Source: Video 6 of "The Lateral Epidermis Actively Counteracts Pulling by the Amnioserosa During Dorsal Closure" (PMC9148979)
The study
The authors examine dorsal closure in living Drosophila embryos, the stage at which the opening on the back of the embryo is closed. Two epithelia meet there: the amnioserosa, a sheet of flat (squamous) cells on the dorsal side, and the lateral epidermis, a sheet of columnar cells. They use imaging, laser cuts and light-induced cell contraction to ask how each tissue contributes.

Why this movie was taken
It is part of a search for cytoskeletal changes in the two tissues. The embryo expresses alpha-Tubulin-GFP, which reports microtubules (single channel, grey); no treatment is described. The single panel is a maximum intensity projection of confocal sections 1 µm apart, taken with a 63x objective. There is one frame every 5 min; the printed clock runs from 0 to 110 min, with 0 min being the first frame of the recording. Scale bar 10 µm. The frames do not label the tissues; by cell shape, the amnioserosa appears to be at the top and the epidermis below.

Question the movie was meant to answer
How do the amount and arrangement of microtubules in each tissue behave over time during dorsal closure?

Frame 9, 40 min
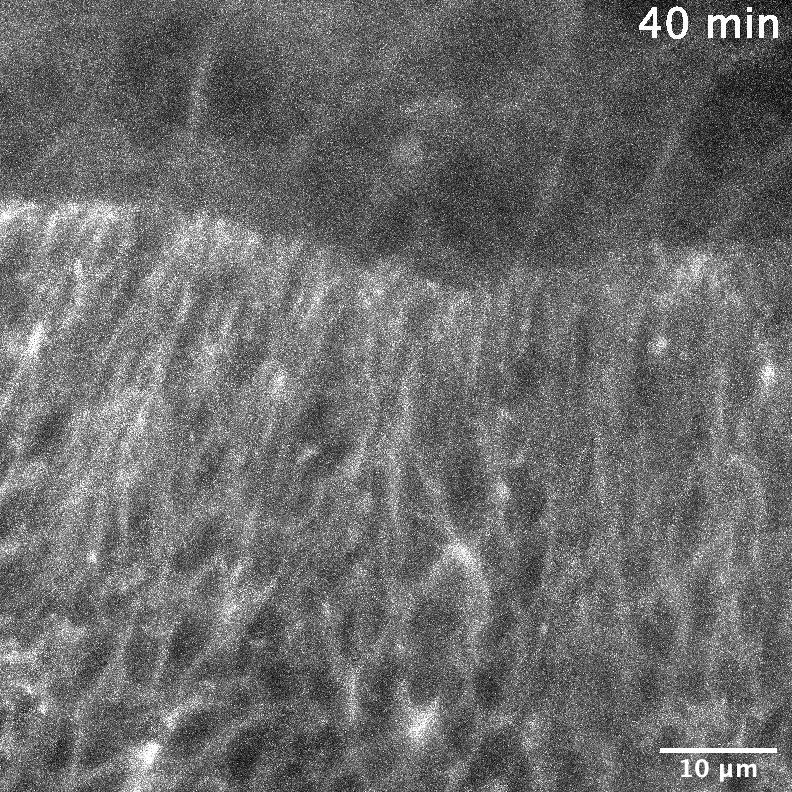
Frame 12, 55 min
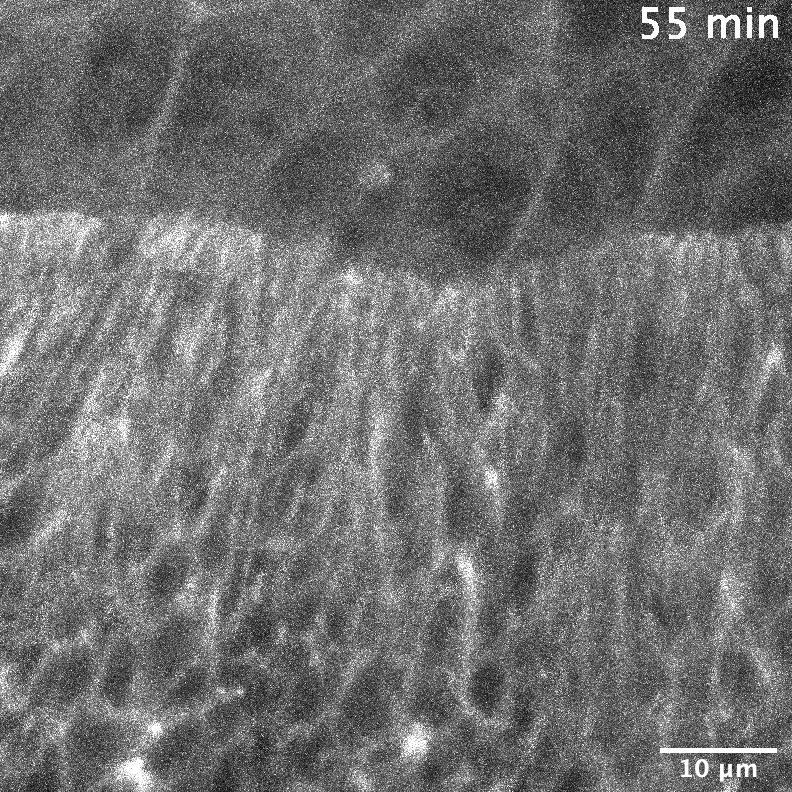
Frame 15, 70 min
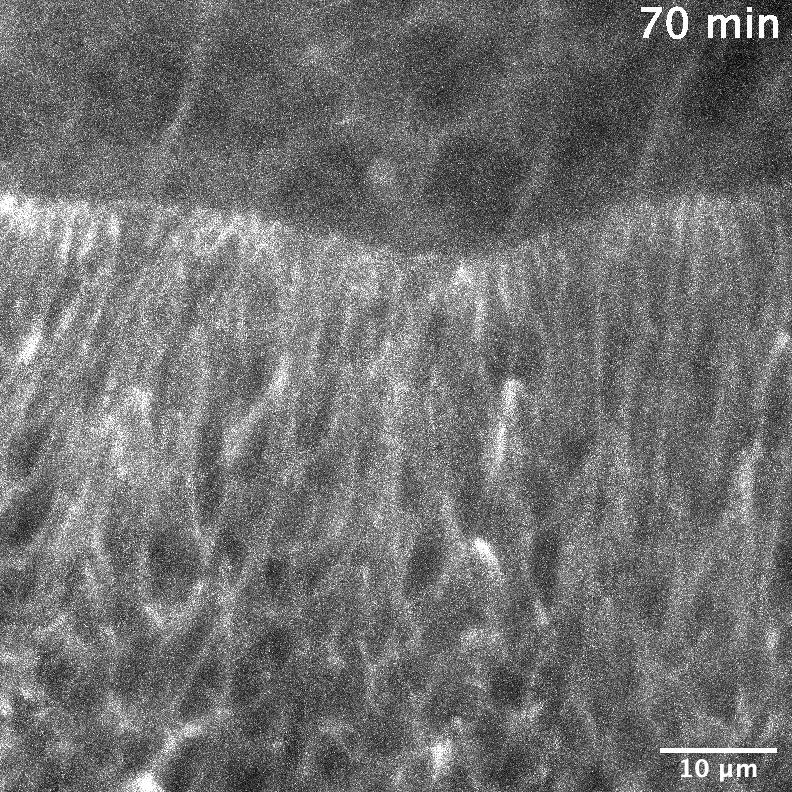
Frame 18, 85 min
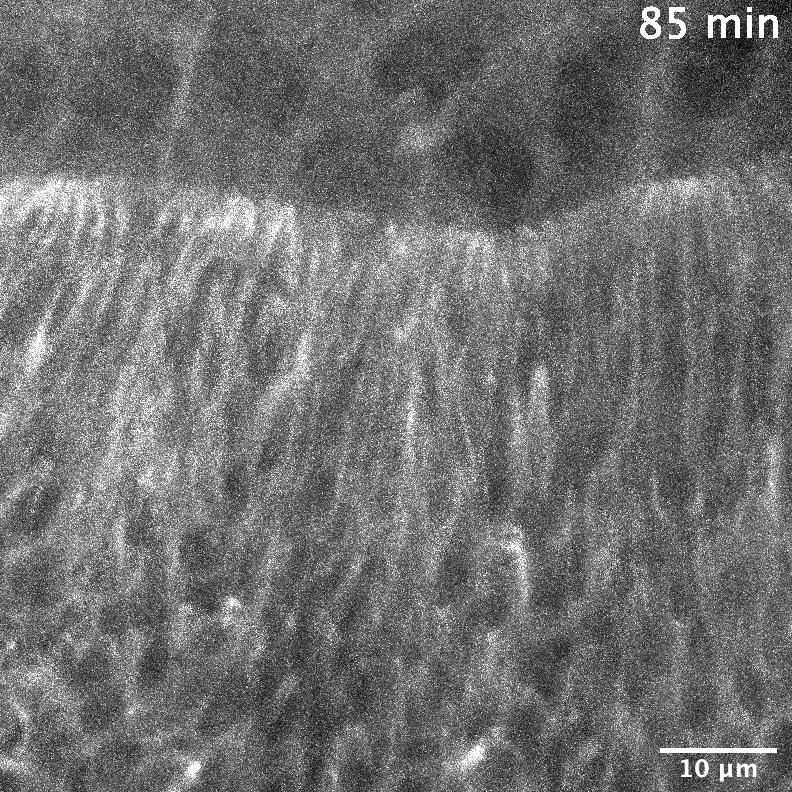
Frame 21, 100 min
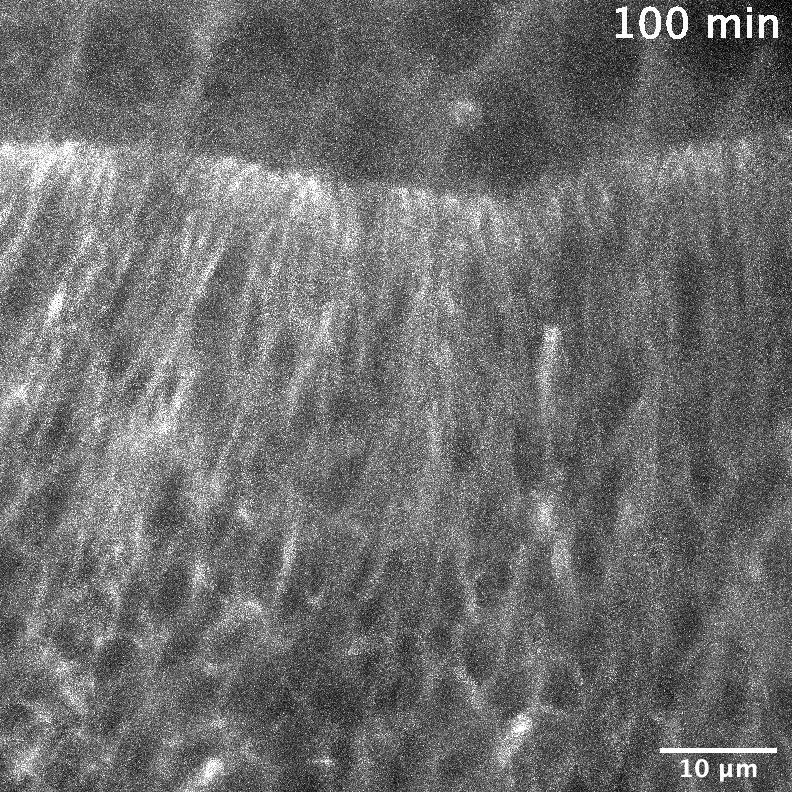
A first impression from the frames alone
Tubulin-rich spindle-shaped structures may form a regularly spaced row behind the front. Elongated, unusually bright tubulin structures recur at a similar distance behind the edge: one at the far end of each flank, one on the left-hand (close-up) flank, and a spike below the bay. At 60-80 min neighbours are roughly 20-24 µm apart. The bright structure on the right-hand flank can be followed back to 0 min at nearly the same depth behind the edge. The notes treat such spots as isolated, poor rulers. Regular spacing would instead suggest a patterned cell type, such as sensory-organ cells, neurons or cells at a segmental position. Identity is a guess, and four objects make weak evidence for periodicity.

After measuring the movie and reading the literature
Four tubulin-bright slivers, possibly sense organs
In one closing fly embryo, four tubulin-rich slivers sit at a similar depth behind the advancing skin edge, about 22 micrometres apart; they may be once-per-segment sense organs, but no marker tests this and their spacing is shorter than that of the bright spots in the paper's other embryos.

The question was whether a few bright, spindle-shaped tubulin structures behind the leading edge are isolated spots or a patterned row. The tests that would settle it cannot be run here: there is no sensory or segment marker with tubulin, no second live tubulin embryo and no longer front. Two comparisons with the other movies go against a simple match.

What is seen. Blob detection finds almost nothing above 10 µm behind the edge and a concentration at about 12-16 µm. In an aligned average of frames 11-20, four bodies 2.5-4 µm long lie at x = 2, 24, 45 and 68 µm, all 13.1-13.6 µm deep. All four are detected together in 5 of 23 frames; in those, every spacing is 20-24 µm. Random placement matches this in about 0.3-0.9% of draws, but the test is post hoc on three intervals from one embryo. One object is weak, two touch the border, and other candidates appear in the band in some frames.

The E-cadherin movies offer a longer front. Both with a large enough field (2 of 2) show bright spots in a row starting about 12-17 µm behind the edge. In Video 2 they are spindle-shaped, and 1 of 2 visible columns has a second spot 15 µm further ventral; in the tubulin movie 1 of 4 bodies has a clear partner 12-15 µm below it. Supplementary Figure S2A has one bright E-cadherin body between two Engrailed stripes.

Against equating them: E-cadherin spots are 27-36 µm apart, not 22, and their row recedes to 20 µm or more behind the edge, while the tubulin row deepens by only about 4 µm. The Engrailed stripes are 22 µm apart only if an unlabelled bar is 10 µm.

The best single reading is developing external sensory organs, of which four dorsal ones occur in each abdominal hemisegment. I put it at about one half. Sub-epidermal neurons or tracheal tips, other segmental cells, and chance alignment of ordinary bundles remain open. Mitotic spindles and migrating blood cells are excluded by bodies tracked in 14-18 frames.

The paper does not mention these bodies; Figure 7A shows them unmarked. Segmental sense organs are textbook biology. What would be new is only that they are visible as tubulin-bright bodies during closure, and that needs tubulin-GFP with a sensory marker and Engrailed over several segments and embryos.

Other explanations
(1) Ordinary bright microtubule bundles aligned by chance: for it, n=4, weak B, extra candidates in the band, two border objects, all four together in 5 of 23 frames, post hoc test; against it, persistent tracks, a narrow depth band, and chance regularity 0.3-0.9%. About 0.2. (2) Sub-epidermal repeated structures (multidendritic neurons, tracheal tips, muscle attachments): for it, the projection hides depth; against it, bodies keep step with the epidermis. Not excluded, about 0.2. (3) Non-sensory epidermal cells at a segmental position: not excluded, about 0.09. (4) Mitotic spindles or blood cells: against them, 14-18 frames of persistence without migration; brief mobile dots elsewhere (x about 55-59, frames 7-10) are another class. About 0.01. (5) Saturation or drift: saturated pixels 0.5-1% including labels; neither would make a depth band. Negligible.

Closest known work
Nearest opened: PMC552318 (FlyPNS; passages), the stereotyped external sensory organs in each abdominal hemisegment, including dorsal desA-D. Same: a segmentally repeated dorsal set. Differs: in the passages read, no tubulin imaging in closure, spacing or distance from the edge. Left as new: only the tubulin brightness and position of such bodies in a closure movie, if the identity is right. PMC5339884 (passages): dorsal-ventral microtubule bundles in edge cells during closure; no row of bright bodies in the passages read. Openings only: PMC12169854, PMC7849905, PMC5769580, PMC3271965.

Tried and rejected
Cell width from leading-edge tubulin stripes gave no usable autocorrelation peak (-0.11 to 0.004), so the period could not be expressed in cells per segment. First edge trace failed in frames 22-23 and was redone. Figure 7B does not resolve comparable bodies at its published size, so the fixed tubulin images neither repeat nor exclude the row. Video 1 spacings and depths and Video 2 depths were read from gridded or displayed images by eye, not fitted. Automatic spot picking in Video 1 mostly caught amnioserosa junctions. Literature search for E-cadherin-bright embryonic sensory organs found no direct match.

